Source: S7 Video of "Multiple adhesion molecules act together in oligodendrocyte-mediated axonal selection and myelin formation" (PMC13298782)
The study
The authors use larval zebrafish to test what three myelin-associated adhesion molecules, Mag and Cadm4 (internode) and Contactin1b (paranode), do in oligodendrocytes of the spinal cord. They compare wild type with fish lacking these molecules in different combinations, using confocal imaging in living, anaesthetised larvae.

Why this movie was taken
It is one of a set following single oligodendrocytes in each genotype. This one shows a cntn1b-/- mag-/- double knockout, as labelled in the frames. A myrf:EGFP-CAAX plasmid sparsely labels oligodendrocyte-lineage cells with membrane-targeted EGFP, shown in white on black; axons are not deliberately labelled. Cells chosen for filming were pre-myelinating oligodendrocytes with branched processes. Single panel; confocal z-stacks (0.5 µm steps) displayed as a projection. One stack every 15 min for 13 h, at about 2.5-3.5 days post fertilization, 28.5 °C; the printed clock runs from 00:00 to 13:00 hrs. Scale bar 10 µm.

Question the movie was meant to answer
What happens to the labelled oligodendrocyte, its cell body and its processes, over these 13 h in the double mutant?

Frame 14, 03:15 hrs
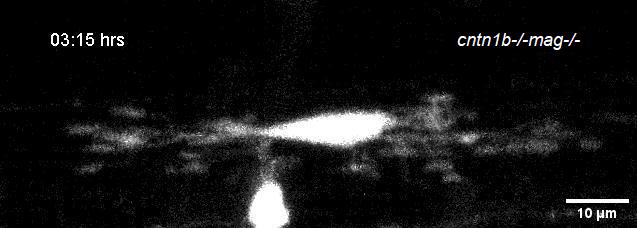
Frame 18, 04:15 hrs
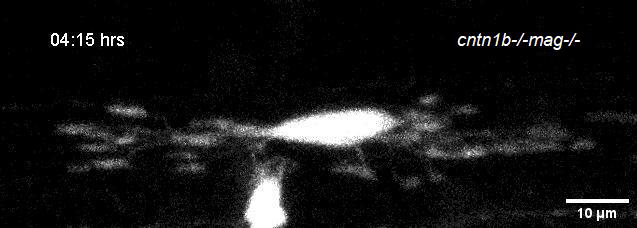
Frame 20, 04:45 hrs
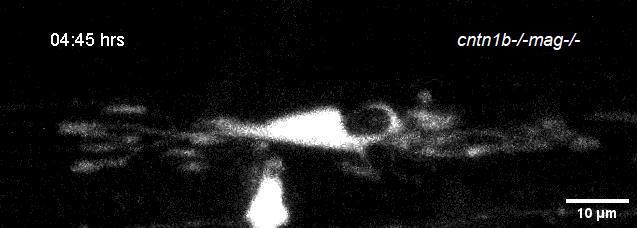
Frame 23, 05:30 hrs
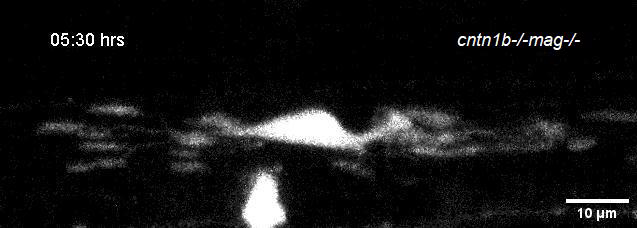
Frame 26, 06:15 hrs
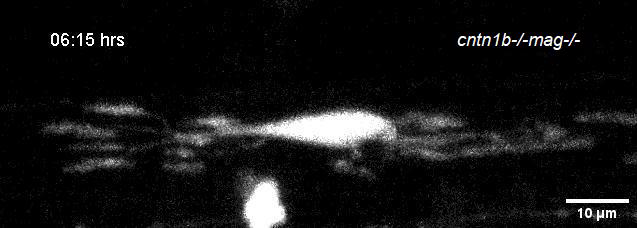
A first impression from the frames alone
A cell-sized space opens in the soma, becomes an open notch, and is completely repaired within about 1.75 h. Frames: the soma is a filled spindle at 04:15. By 04:45 its blunt end holds a round dark space about 7-8 µm across with a thin outer rim, while the soma's outer limit hardly moves. At 05:00 the rim is smaller and separated from the bright soma by a V-shaped gap. At 05:30-05:45 only an open notch with a narrow bridge along the base remains, and by 06:15 the soma is filled again. The arbor stays intact throughout. Inference: candidates are cupping and release of an unlabelled cell, a giant vacuole that ruptures or empties, or transient displacement of cytoplasm around the nucleus. The open, background-dark notch fits an external body pressing in better than a sealed vacuole. Knowledge: oligodendrocyte membrane can wrap neuronal cell bodies, more so when these adhesion molecules are missing, so an aborted mistargeted wrap by the soma itself is possible. The background does not predict this event.

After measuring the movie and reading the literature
A hole briefly opens in a myelin-making cell
In 1 filmed cell that makes myelin, in a mutant zebrafish larva, a round gap about 7 µm wide opened in one end of the cell body, became an open notch and closed within two hours while the cell survived; what made the gap was not seen.

This is one event in one cell. Whether the space was closed above and below, and what filled it, cannot be tested: there are no z-slices and no second label.

An oligodendrocyte choosing axons normally keeps a compact cell body while its processes search. In this cntn1b-/- mag-/- cell the body is a filled spindle at 04:15. At 04:30 a round hole 4 µm wide with a complete bright rim lies in its blunt end. From 04:45 to 05:45 the gap is 7.1-7.6 µm wide, about 1 µm less or 0.5 µm more at other thresholds. The dorsal wall disappears, leaving an open notch over a ventral bridge, and by 06:15 the end is filled. Because the image is a maximum projection, bright material must be missing through the depth of the cell.

It is not an imaging fault: seven successive stacks show it, and the arbor moves 0.6 pixels or less. Material mostly moves aside: 26-29 µm² is lost at the site and a similar area is gained elsewhere. That is not exact, for the brightest area shrinks by about 15%. The cell is intact at 13:00.

None of five other movies shows such a hole, including another cell of the same genotype. The sudden-loss measure is 7.0 µm² here and at most 3.4 elsewhere. Yet a wild-type soma forms a small notch for about an hour and a triple-mutant soma reshapes often. So no genotype effect can be claimed, and this may be an extreme of ordinary pliability.

I slightly favour an unlabelled body pressing in and leaving, because the width stays steady and the notch stays open after its wall has gone. Against it, nobody sees the body, and the first hole is small and enclosed. A vacuole that opens outward, or contents withdrawing and returning, are together about as likely. 'Repair' is not shown.

The paper prints this cell with its notch in Fig 3A at 05:30, without comment. Its cell-body ensheathments are process-borne wraps (Fig 2). The nearest published behaviour is processes touching cell bodies and retracting (PMC6912162), and wraps that vanish over days (PMC5912901). A rapid reversible opening in the oligodendrocyte's own soma was not found in seven limited searches. The authors' z-stacks could show whether the space was closed; its contents would need a second label.

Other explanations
1) Giant vacuole that grows, opens outward and collapses: about 22%. For: closed 4 µm ring first, then 7 µm, then a wall lost on one side. Against: constant 7.5 µm notch after opening. 2) Autonomous movement of cytoplasm or nucleus to the other end, leaving an emptied tip that refills: about 23%. For: reciprocal areas of the two halves; soma reshaping in S5 and a small notch in wild type S2. Against: sharp complete ring at first sight. 3) Motion, stitching, focus or display artefact: about 3%. Against: 7 consecutive stacks, drift of at most 0.6 px, arbor and second cell unaffected. 4) Early death: about 2%; the cell survives. A nucleus simply becoming visible is very unlikely, since membrane above and below would remain in a maximum projection.

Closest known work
PMC6912162 (opened, passages), nearest: 2.5 min zebrafish time-lapse; control exploratory processes associate with cell bodies and then almost always retract; nfascb loss leaves them wrapped. Same: reversible contact of an oligodendrocyte with a cell body. Different: made by processes. PMC5912901 (opened, passages): wild-type cell-body wraps are mostly transient, 11 of 13 gone between 4 and 8 dpf. Same: reversible; different: wraps by processes, lasting days. PMC13298782 (source, opened): ectopic cell-body ensheathment. What is left as new is only the site and speed: a reversible, cell-sized opening in the oligodendrocyte's own soma within 2 h. Abstracts only: PMC6805957 (adhesion loss gives myelin around neuronal cell bodies), PMC11196655 (neutrophils pass through endothelial cell bodies), PMC8534218 (cell-in-cell structures), PMC4553390 (motile microglia in zebrafish spinal cord), PMC3648797 (OPC swelling before soma movement).

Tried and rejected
Drift and repeated frames: tested, rejected. First ring detector failed its positive control at frame 19; its zeros are discarded. Second ring detector found frame 19 (12.1 µm²) but missed frame 20 and fired on many arbor loops elsewhere, including wild type; not used. Fixed-mask loss in other movies was confounded by soma movement. A moving dark body linking the faint ring near the second cell (frames 15-21) to the hole could not be shown. 'Material fully conserved' was narrowed: true above threshold 120, not above 180. 'Repair' dropped: no damage shown. My first report's 'partly supported' is changed to 'cannot tell', as three mechanisms remain open.

